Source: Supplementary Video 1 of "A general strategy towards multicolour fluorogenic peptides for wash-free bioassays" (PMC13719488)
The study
The authors couple the amino acid tryptophan to ordinary bright dyes so that it quenches them, build the resulting amino acids into peptides, and test these as probes for imaging cells without washing.

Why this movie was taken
It is one of three movies testing model peptides that differ only in dye. Live E. coli, in PBS on a poly-D-lysine-coated chamber, received peptide 22 (25 µM). This peptide is the sequence KKRFSFKKF, with a reported affinity for lipid bilayers, carrying a quenched hydroxyphenylfluorone (HPF) dye at its N-terminal end. The dye is designed to be dim in water and brighter in less polar or more viscous surroundings. Recording began immediately after addition, with no pre-incubation or washing. Single-panel confocal time-lapse, 63× objective, excitation 452 nm; magenta is peptide fluorescence, and there is no other marker. The file has 18 frames, played at 10 fps; the real interval is not stated and no clock or scale bar is visible in the two frames seen.

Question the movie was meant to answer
How does the peptide signal in and around the bacteria behave over time after addition, where is it, and is it the same in all cells?

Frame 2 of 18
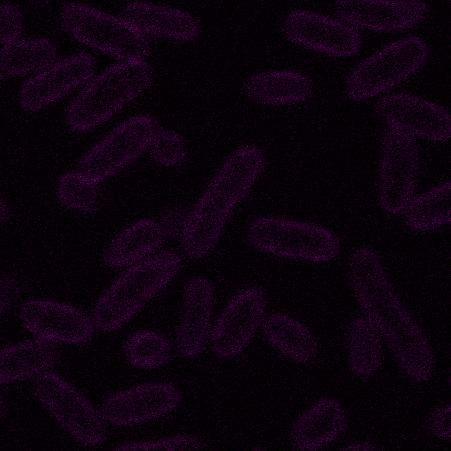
These are live E. coli, each wrapped in a Gram-negative envelope: an outer membrane whose outer face is negatively charged lipopolysaccharide, a thin peptidoglycan wall in the periplasm, and an inner membrane that encloses the cytoplasm and normally limits the entry of charged peptides. Peptide 22 carries five basic residues and three phenylalanines, so it is probably drawn to the anionic surface first and then settles its aromatic side chains into lipid. Its dye should brighten as it leaves water, so the signal reports both how much peptide is present and what surrounds it. The experiment asks how quickly the envelope takes up the peptide, whether it goes further in, and whether any cells differ.

The peptide has probably just bound the envelopes, all at once: no cell is visible in the preceding frame, and now nearly every rod has a faint rim around a dimmer interior, and one short profile, probably a cell seen nearly end-on, forms a ring. The medium stays almost black although it contains the probe, as expected if free peptide is quenched. Confocal resolution cannot tell outer from inner membrane, and the weak interior haze could be out-of-focus envelope or a little internal peptide. Autofluorescence is less likely if the blank frame was taken at the same settings. No cell yet stands out as clearly permeabilised by filling brightly.

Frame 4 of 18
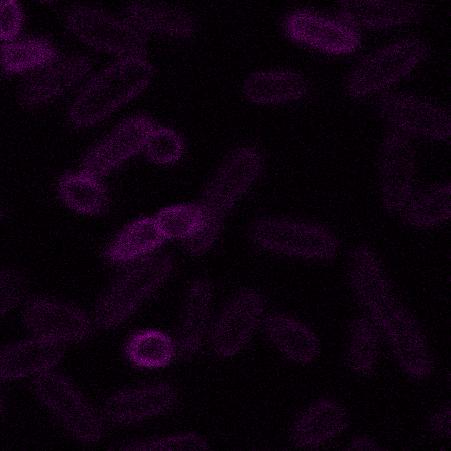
The bacteria no longer respond alike: a minority appear to take up much more peptide into their envelopes while most stay dim. The near end-on cell brightens stepwise across both intervals yet keeps a dark centre, so its added signal is still mainly envelope-bound. A touching pair also brightens over both intervals, though one partner was barely in focus at first, so part of its gain may be optical. By contrast, one flat-lying rod stays faint until the last interval, then jumps by more than half, with signal across the cell body as well as the rim. Such gains suggest that bound cationic peptide disturbs the outer membrane and lets more peptide reach lipid, but permeabilisation is only a guess.

Most other rods lose their crisp rims and dim slightly, while short, upright or tilted profiles sharpen into rings. The focal plane has probably risen, so neither the dimming nor every new ring reports peptide binding, and the body signal may partly be upper envelope. Focus alone poorly explains the flat rod's jump. The medium remains dark, consistent with quenched free probe.

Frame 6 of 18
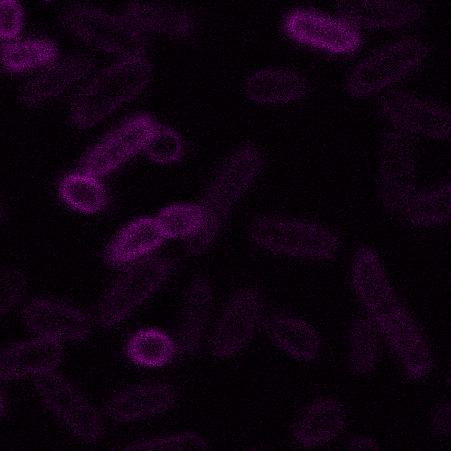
More cells are joining the strongly labelled minority, so peptide 22 is probably loading envelopes cell by cell rather than evenly. A tilted rod and the short profile touching its end brighten over both intervals, a steadier rise than the flat rod's earlier jump. Yet the small upright ring at the rod's other end stays dim in sharp outline. These neighbours meet nearly the same peptide, so local supply poorly explains the contrast; differences in outer-membrane integrity or growth state are likelier guesses. Two rods lying end to end also begin to brighten, most clearly at their outer poles, while most others stay faint.

The flat rod now shows a clear bright rim around a dimmer body, which favours envelope binding over wholesale cytoplasmic filling. One cell of the touching pair loses its dark centre, from either entry or focus on its upper envelope. The first bright ring gains little, perhaps because its accessible sites are filling.

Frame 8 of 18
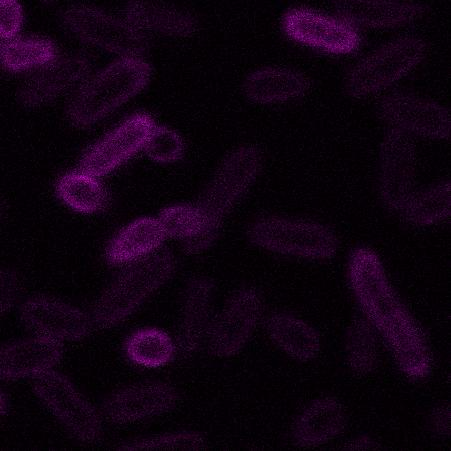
The end-to-end rods now join the strongly labelled group: peptide 22 accumulates over both intervals, spreading from the early polar signal along both envelopes. The two rise together, so they are probably sisters, or one dividing cell, sharing a similar envelope state; a nearby rod lying alongside them stays faint, which again argues against local supply. Their brightest outer pole may reflect curved membrane packed into the optical section, or a real polar preference such as for anionic cardiolipin, but this movie cannot separate these.

Cells labelled earlier differ in how far they have got. The flat rod and the first bright ring gain little and keep dimmer interiors, consistent with their accessible envelope sites approaching saturation, whereas the tilted rod still gains about a quarter. In the touching pair, one cell dims and blurs while the other loses its dark centre, so tilt or focus is a likelier cause than peptide loss or entry. A large faint rod beside the tilted one gains a clearer, brighter rim, perhaps starting to load.

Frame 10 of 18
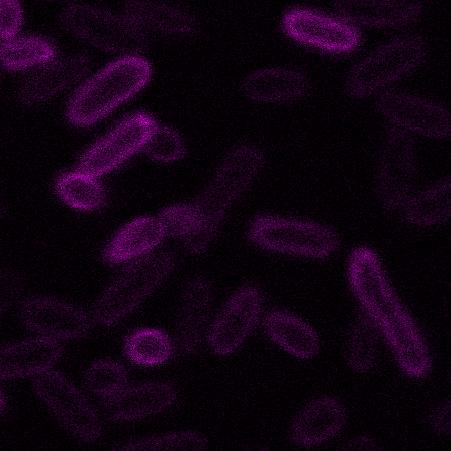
Four more bacteria switch from weak to strong peptide 22 labelling, each on its own schedule. The large rod suspected of starting to load brightens around its whole perimeter within one interval, nearly doubling at the rim, then rises more slowly. The flat rod near the end-to-end pair climbs over both intervals, while two neighbouring rods stay faint until the second, then gain together. Staggered, rapid rises followed by slowing suggest a threshold: bound peptide may loosen the lipopolysaccharide layer and expose more lipid to further peptide. Staining alone cannot prove that barrier failure.

The newly loaded cells keep dark interiors inside bright rims, so most of the added signal is at the envelope. The tilted rod now shows the same pattern, which makes filling of its cytoplasm unlikely. The large rod's even onset suggests that polar-first labelling is not general. Many others stay faint. A dim ring appears among them in one interval and stays, while its neighbours keep their focus, so a cell has probably settled there from the medium, carrying no more label than the other faint cells.

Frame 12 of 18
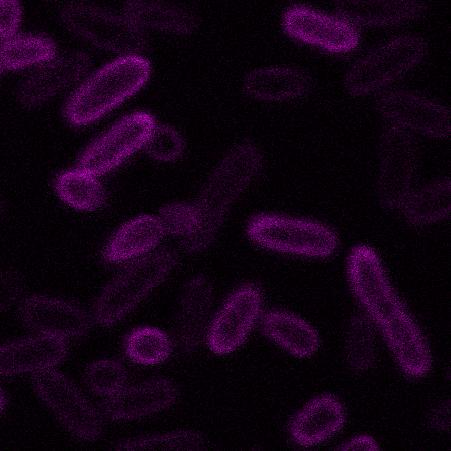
Peptide 22 continues to recruit cells one by one. A short oval cell and another at the nearby field edge, both faint until now, load abruptly in the second interval, the oval cell as a bright rim around a dark interior. This again fits a local loss of envelope resistance, after which peptide probably reaches lipid quickly. The two neighbouring rods that began together now diverge: one climbs over both intervals while the other gains only modestly, so uptake rate seems to vary as well as onset. The rod near the end-to-end pair keeps filling its rim.

The short cell at the tilted rod's end shows a slightly less distinct dark centre without brightening much overall. Slow entry is possible, but so is tilt or focus on the upper envelope. The first flat rod, the first bright ring and the large rod still have darker interiors. Many faint rods and the small dim ring remain weakly labelled, and the medium stays dark, so free peptide is still poorly emissive.

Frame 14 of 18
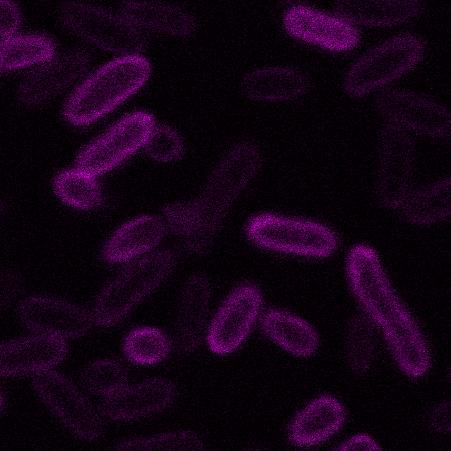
The first flat rod, loaded at its envelope since early on, now gains a second, sudden rise: in the last interval its body brightens by more than half and its rim by about a fifth, and the dark centre largely disappears. Its outline stays sharp and its neighbours do not shift in the same way, so peptide entry across the inner membrane is a reasonable guess. In other work with nona-arginine, E. coli likewise went from bright rims to a filled cytosol, with membrane damage (PMC11292251). A small change in tilt or focus onto its upper envelope is not excluded.

One more bacterium clearly starts to load. A long rod near the first flat rod gains a distinct rim around a dark interior, mainly in the second interval, still well below the strongly labelled cells. The oval cell and its edge neighbour rise further in the first interval, then level off; the two neighbouring rods and the rod near the end-to-end pair are still climbing. Many faint rods remain weakly labelled. The blurred cell of the touching pair dims further, probably as it leaves focus.

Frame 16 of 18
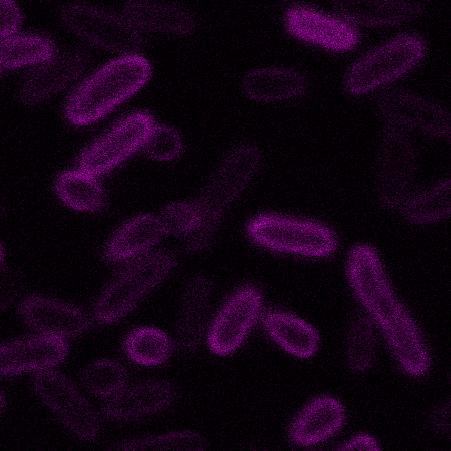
Peptide 22 loading now advances mostly in slow starters, while most strongly labelled bacteria change little and no cell loads abruptly. The late-starting long rod gains by similar steps in both intervals and keeps a dimmer interior. A rod cut by the field edge, among the faint cells, climbs too, and the shorter rod beside it begins to rise. These slow rises show that cells differ in uptake rate as well as onset, perhaps because their outer membranes still partly resist the peptide. Many other faint rods do not change, so a general refocusing is an unlikely cause.

The first flat rod keeps its new even glow and its body fills a little further, so the change was not a flicker; it remains the best candidate for peptide entry, although its upper envelope could give the same pattern. The first bright ring, by contrast, recovers a clearly dark centre, so its earlier filling was probably tilt or focus. The touching pair points the same way: the blurred cell regains signal and some outline while its partner dims. The slower of the two neighbouring rods still gains and shows a clear rim.

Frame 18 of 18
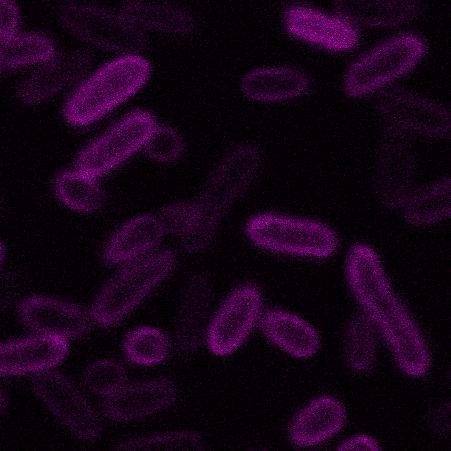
The large rod now repeats what the first flat rod did: its body brightens by more than half and its rim by about a fifth, mostly in the first interval, while its outline keeps its width and sharpness. The tilted rod beside it does not brighten, and the end-to-end rods show slightly darker interiors, so a shared focus shift poorly explains it. Two cells have thus gone from rim to body labelling at different times, which favours late entry through a damaged inner membrane, although only a permeability marker could show it.

Recruitment has not ended. The isolated faint rod near the first flat rod brightens at its rim over both intervals; the long rod, the rod cut by the field edge, the short rod beside it and another long faint rod also climb, and the rod alongside the end-to-end pair brightens in the last interval. Many other faint rods stay unchanged, which again argues for peptide loading over refocusing.

Overall, the peptide emits mainly at the envelope, in still-dark medium. Individual cells level off at the rim, but the population is still loading when the movie stops.

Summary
Peptide 22 is cationic and partly aromatic, so it probably binds the anionic lipopolysaccharide surface first and then settles into lipid, where its dye emits. Frame 1 shows no cells; at frame 2 nearly every rod carries a similar faint rim. By frame 4 a few cells load strongly, including the near end-on ring and the first flat rod. The tilted rod follows by frame 6, the end-to-end rods by frame 8, four more cells by frame 10, and the oval cell and an edge neighbour by frame 12. The long rod starts at frame 14, and several faint rods climb between frames 14 and 18. Most loaded cells rise and then slow, keeping dimmer interiors, but two later brighten across the body: the first flat rod at frame 14 and the large rod at frame 17. Each envelope probably resists until bound peptide loosens it, but barrier failure was not measured. Focus shifts and possible bleaching limit small comparisons. The real interval is unstated, so no rates follow.

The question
The movie answers this partly. Peptide signal first appears on all cells together, then increases in a growing subset (frames 4, 6, 10, 14). Single cells level off, but the population does not: new cells are still loading at frame 18. Emission is concentrated at the envelope, shown best by the large rod's rim at frames 10 and 14, while the medium stays dark without washing. The cells clearly differ: by frame 18 strongly labelled rods lie beside faint ones, and about a third of the cells have hardly changed since frame 2. The movie cannot assign signal to the outer or inner membrane, prove entry in the two filled cells, separate peptide amount from dye environment, or show whether faint cells resist or merely lag.

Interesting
Loading is staggered and often abrupt, even between neighbours (frames 4–14). This could mean a self-reinforcing loss of outer-membrane resistance. The companion movies, with other dyes at lower dose, show the same cell-by-cell onset after an even faint rim, so it is unlikely to be a quirk of this dye. I am confident of the staggering, less so of the cause. Adding NPN or a periplasmic reporter, varying magnesium, and using lipopolysaccharide mutants would test it.

The end-to-end rods brighten together, first at their outer poles (frames 6–10), so sisters or halves of a dividing cell may share susceptibility. In work with LL-37, E. coli absorbed peptide more readily late in the division cycle (PMC6298785). With one pair, confidence is low; tracking lineages before addition would test synchrony, and cardiolipin-deficient mutants the polar start.

The first flat rod (frames 13–14) and the large rod (frames 16–18) gain body signal by more than half after a period of steady rim labelling, at different times and without matching changes in their neighbours. Late inner-membrane crossing is my preferred reading, as seen with nona-arginine (PMC11292251), with moderate confidence because each cell could also have tilted. Z-stacks with propidium iodide and cytoplasmic GFP would separate these, and regrowth would show whether loaded cells survive.

